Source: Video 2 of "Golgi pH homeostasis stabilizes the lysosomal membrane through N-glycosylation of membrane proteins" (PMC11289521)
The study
The authors use mouse embryonic fibroblasts (MEFs) lacking GPHR, the Golgi pH regulator (a counter-ion transporter), to ask how control of pH inside the Golgi apparatus bears on protein N-glycosylation and on lysosomal membranes.

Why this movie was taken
It is one of four FRAP (fluorescence recovery after photobleaching) movies, covering two GFP-tagged glycosyltransferases in two cell lines. Here the cells are Gphr-/- MEFs carrying an empty control vector (Vec); the comparison line is the same knockout with GPHR-3xFlag put back. The cells stably express B4galt1-GFP, a Golgi galactosyltransferase; the bright signal is this GFP in the Golgi apparatus. An elliptical part of the Golgi was bleached with a single laser pulse. Live confocal imaging, 100x objective, 37°C; single grayscale panel. Images were taken every 15 s for 7 min; a clock in seconds is printed on later frames (last: 420 sec). The first frame has no clock and may be pre-bleach, which is not certain. No scale bar is visible.

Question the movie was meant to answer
How does the B4galt1-GFP signal in the bleached part of the Golgi behave over time after photobleaching in cells without GPHR?

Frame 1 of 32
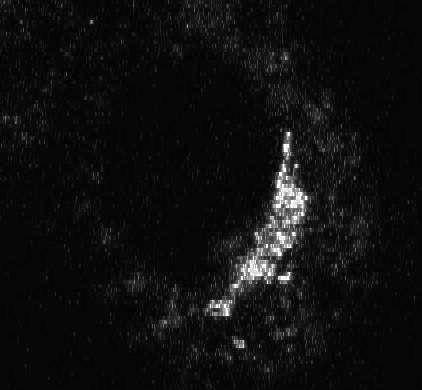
This fibroblast concentrates B4galt1-GFP in its Golgi ribbon, the linked stacks of flattened cisternae where glycoproteins mature. B4galt1 is a membrane-anchored enzyme, known mainly from the trans side, that adds galactose to N-glycans in the lumen. In other work, such enzymes diffuse laterally within cisternal membranes and stay in the Golgi through retention and retrograde vesicle recycling. Proton pumping acidifies the lumen, and GPHR supplies counter-ion flow that supports it; without GPHR, Golgi pH is expected to rise, which could change how the enzyme is held, partnered or sorted.

Bleaching will destroy GFP fluorescence in one part of the ribbon, leaving the enzyme itself in place. Any return must then come mostly from unbleached enzyme arriving through connected membranes or by vesicles, with new synthesis probably minor over 7 min. Recovery thus reports mobility and supply, not galactosyltransferase activity.

Here the Golgi is a compact, elongated ribbon beside a large dark area that is probably the nucleus, with a few separate bright elements nearby, possibly fragments or carriers. Weak signal elsewhere may be enzyme in the ER or vesicles, or background. The ribbon shows no clear elliptical gap, so this is probably the pre-bleach state, with B4galt1 still Golgi-localized despite GPHR loss.

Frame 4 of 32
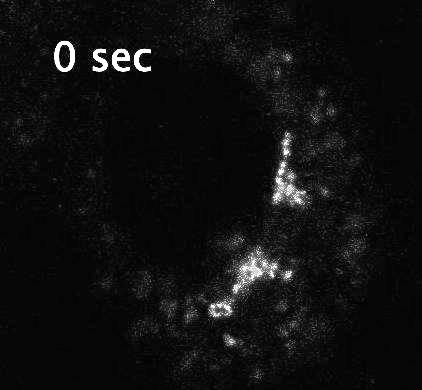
The laser has silenced GFP across the middle of the Golgi ribbon, leaving the B4galt1 there present but largely invisible, so the clock's 0 s is the starting point for recovery. The marked ellipse held a continuous, mottled stretch of enzyme-rich membrane before the pulse, which confirms that the first frame was pre-bleach. Now only near-background signal remains between two bright flanks. The membranes themselves have probably not been cut.

Both flanks can act as reservoirs: if their cisternae connect to the bleached stretch, fluorescent enzyme can diffuse in from either side, while vesicles could deliver it more patchily. The steep edges show that exchange did not refill the gap during bleaching, but say little yet about minutes-scale mobility.

At the far end of the ribbon, one element resolves as a ring, present before the pulse and so not caused by it. It may be a curled or swollen cisterna, with B4galt1 in its limiting membrane; one cell cannot tie that to GPHR loss.

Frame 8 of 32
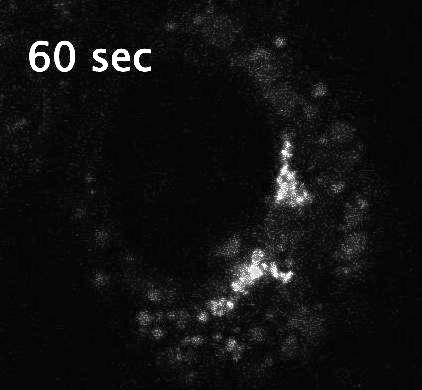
Over the first minute, the bleached stretch of the Golgi begins to regain fluorescent B4galt1, but only a little. The faint haze between the flanks climbs clearly above its 0 s level while the cytoplasm beside it stays flat, so unbleached enzyme is arriving; the gain by 60 s is still less than a tenth of what the pulse removed. Both flanks stay bright with steep inner edges, so no bright wave of enzyme is spreading in. In wild-type fibroblasts of this kind, a cis-Golgi membrane protein refills a bleached ribbon very quickly, through tubules that join neighbouring cisternae (PMC4058077). Here exchange looks slow or limited. The flanks and bleached stretch may be poorly connected, or the enzyme may be held in slow-moving assemblies; this cell alone cannot separate these or assign the cause to GPHR loss.

The Golgi membranes themselves keep remodelling: the ring becomes a beaded cluster, and the neighbouring flank's side arm bends into a hook. Small peripheral puncta shift too, probably carriers or fragments, but none visibly delivers a bright patch into the gap.

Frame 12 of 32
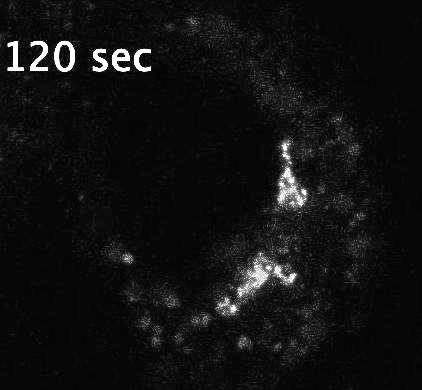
Two minutes after the pulse, the bleached stretch of Golgi still lacks most of its fluorescent B4galt1, but the trickle of unbleached enzyme continues. The weak, grainy haze has gained about a tenth of the signal the pulse removed, and it is becoming denser toward the hooked lower flank, where a few faint specks appear from about 105 s. Enzyme may be entering faster from that side, by vesicles or thin connections. No bright front spreads inward and both flanks keep steep inner edges without obvious depletion, so exchange remains slow after the first minute.

The enzyme-bearing membranes are not frozen, however. The beaded cluster compacts, briefly looks like an open ring again, and ends closer to the neighbouring flank; whether they join is unresolved. Peripheral puncta change position or focus, so local membrane movement continues while the gap refills only slightly. That favours poor connectivity or restricted enzyme mobility over a general halt in Golgi dynamics, but cannot distinguish between the two.

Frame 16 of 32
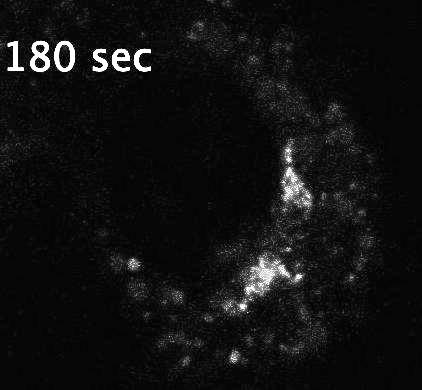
By 180 s, the bleached stretch still holds little fluorescent B4galt1, though the haze linking the two flanks now persists from frame to frame and is denser than at 120 s, about 15% of the signal lost to the pulse. That fits a slow trickle of unbleached enzyme through thin connections or by small carriers. One small bright speck lies just inside the gap near the lower flank at 180 s, but a single frame cannot show whether it is a delivered vesicle. Neither flank visibly drains, so most enzyme remains where it was.

The unbleached membranes remodel more than they exchange with the gap. The beaded cluster draws up against the lower flank by about 135 s, then by 180 s dims except for a bright point at the contact; it could be fusing, handing over enzyme or leaving focus. The flank itself shortens, and its hooked arm thins toward a terminal bead. Such reshaping, probably driven by motors on microtubules, can move enzyme-bearing membrane without mixing its contents into the bleached stretch.

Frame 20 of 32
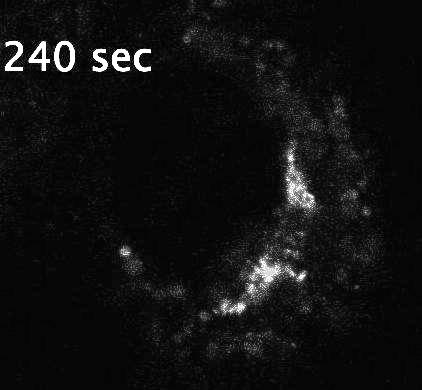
Four minutes after the pulse, most B4galt1 in the bleached Golgi stretch is still non-fluorescent, though the haze has crept up again, to between a sixth and a fifth of the signal lost. The return is lopsided: the haze is now clearly denser toward the lower flank than toward the upper one, so unbleached enzyme probably enters mainly from the lower side. Faint specks beside the hooked arm recur through 240 s, making the one seen at 180 s more likely a real membrane element than noise. They may be small carriers, or bleached cisternae slowly gaining enzyme near the flank; no bright, continuous front advances from either side.

The beaded cluster brightens again by 195 s and remains distinct, so its earlier dimming was probably a focus change rather than enzyme handed to the flank. The lower flank then narrows and tapers toward it, leaving the two close or touching, though continuity is unproven. A bright punctum creeps along the nuclear edge while another below the ribbon disappears by 240 s, probably by leaving focus. Membranes thus keep moving while enzyme mixing into the gap stays limited.

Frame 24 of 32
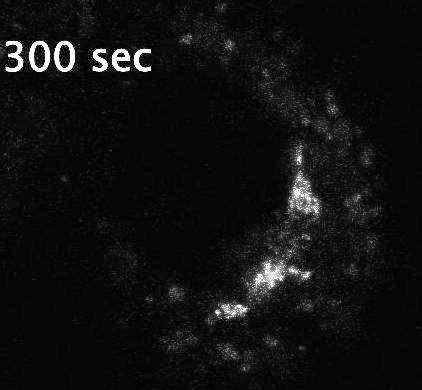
Five minutes after the pulse, fluorescent B4galt1 has returned to a little over a fifth of the signal lost from the bleached Golgi stretch. The haze thickens most on the side of the lower flank and looks more textured, with faint specks and short strands between the flanks at 285 s and a dim streak rising from the lower flank at 300 s. These could be thin tubules, small carriers or bleached cisternae gaining some enzyme; the pattern shifts between frames and stays far dimmer than either flank. A small pool is exchanging, mainly from the lower side, while most enzyme remains confined.

The bright membranes keep reshaping. The upper flank settles slightly toward the gap, its stalk narrowing at a neck, and little signal gathers beneath it. The beaded cluster bears a bright bead at its outer end at 270–285 s, then becomes a compact oval with a dim break from the lower flank by 300 s, arguing against a broad, stable fusion there. The punctum on the nuclear edge fades, through loss of focus or movement away.

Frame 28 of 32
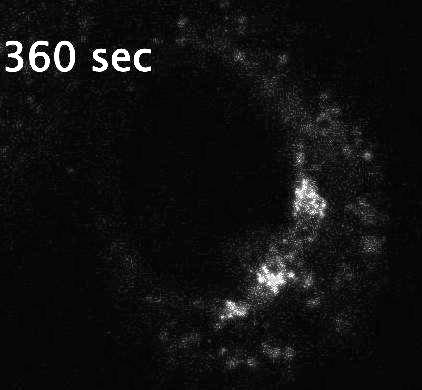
Six minutes after the pulse, the bleached Golgi stretch has regained only about a quarter of the fluorescent B4galt1 it lost, and the rise has nearly stopped since about 285 s. What has returned looks better organised. From 315 s the haze forms a fairly steady band between the flanks, still densest near the lower one, and by 360 s faint strands and specks curve from the base of the upper flank toward the lower one. This suggests that a little unbleached enzyme is entering the bleached cisternae or thin tubules along the ribbon, though carriers passing through could look similar. The flanks remain far brighter, so mixing is incomplete.

The flanks reshape faster than the gap fills. The upper flank's stalk fades to a few dim beads while its body rounds up, through retraction, breakage or tilt out of focus. The lower flank's side arm, extended and bead-tipped at 315 s, dims through 345 s and at 360 s leaves a short stub with a faint, separate spot beyond it. The arm may have retracted, undergone fission or tilted out of focus. The flank's brightest membrane also gathers into a tighter, lobed cluster, while its end toward the detached oval dims.

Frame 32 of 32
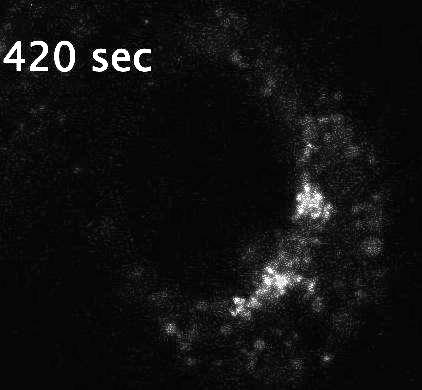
By seven minutes, the bleached Golgi stretch has regained about a quarter of the B4galt1 fluorescence it lost. A dim, grainy band with shifting specks links the flanks, no brighter than at 360 s, far fainter than either flank and still weakest beneath the upper one. The pulse silenced about a third of the whole Golgi signal, so even free mixing would restore only about 60% of the loss; the cell has reached less than half of that. Much of the enzyme has therefore not exchanged on this timescale, either because it is held in slow assemblies or retained domains, or because the cisternae are poorly connected. Blaming GPHR loss, perhaps through altered luminal pH, requires the rescued line and many cells.

Meanwhile, the lower flank regains its side arm by 375 s, and the arm curves downward with a bead near its bend through 420 s. Its dimming at 360 s was thus more likely tilt out of focus than lasting retraction or fission. From 375 s the gap between the formerly detached oval and the flank fills, and from 390 s a beaded bridge joins them, its faintest point more than twice as bright at 420 s as at 360 s. That could be tethering or fusion, though continuity is unproven. Golgi membranes can evidently meet and reshape while the bleached stretch only partly refills.

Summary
This fibroblast holds B4galt1-GFP in the membranes of a compact Golgi ribbon beside the nucleus. The pulse destroyed GFP fluorescence in the ribbon's middle, about a third of the whole Golgi signal, so any return reports unbleached enzyme arriving, through connected cisternae or by carriers, rather than galactosyltransferase activity. At 0 s the bleached stretch was near background between two bright flanks. It then filled slowly: about 7% of the lost signal was back by 60 s, 10% by 120 s, 15% by 180 s and a little over a fifth by 285–300 s, after which the rise nearly stopped at about a quarter. No bright front advanced, but the return was lopsided, roughly twice as strong near the lower flank as near the upper one, so enzyme probably entered mainly from that side. Neither flank visibly drained; so small a return would cost them too little to see. Slow exchange could reflect poor cisternal connections, restricted mobility, or both.

The membranes remained dynamic. The lower flank reshaped and its side arm bent, the upper flank's stalk faded to dim beads after about 300 s, and a ring-like element beyond the lower flank became a beaded cluster, stood apart at 300–360 s, and met the flank through a beaded bridge from 390 s.

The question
In this Gphr-/- cell, B4galt1-GFP returns to the bleached Golgi slowly and incompletely within 7 min. Following the gap as the ribbon moves, about a quarter of the lost fluorescence returns, half of that by about 2 min, with levelling off from about 285 s. Free mixing of the remaining enzyme would restore only about 60%, so the cell gets less than halfway there. Overall image brightness stays steady after the pulse, so acquisition bleaching is unlikely to explain the low return; focus drift and display scaling leave the numbers approximate. The matching movie of a cell with GPHR restored, also bleached of about a third of its Golgi signal, regains about 23% of its loss by 60 s and about 35% by 2–3 min, then levels off. Recovery is thus faster and somewhat greater with GPHR, as expected if GPHR loss slows B4galt1 exchange. One cell of each kind, with different ribbon shapes and bleach outlines, cannot establish that cause.

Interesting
1. A Golgi element separates from the lower flank and later meets it (300–360 s, then 390–420 s). This could be tethering or fusion of a mini-stack, which would make ribbon connectivity changeable within minutes. The renewed contact is clear, fusion uncertain. Bleaching the element alone and watching for refilling would test continuity.

2. The bleached stretch fills from one side. Connections to the lower flank may be better than those to the upper one, so that a few links set the rate of exchange; carriers from the hooked arm, or flank membrane tilting into focus, could look similar. I am fairly sure of the asymmetry, not the cause. Bleaching a small spot inside one flank, compared with a whole stack, and three-dimensional electron microscopy could separate immobile enzyme from broken connections.

3. Many dim puncta surround the nucleus, away from the ribbon. They may be carriers, Golgi fragments, or endosomes and lysosomes holding escaped enzyme; autofluorescence is also possible. The rescued B4galt1 cell has them too, at least as many, while the two St6gal1-GFP movies show far fewer on a dimmer display. They are therefore not a sign of GPHR loss in themselves. Untransfected cells and organelle markers would show whether they contain B4galt1.

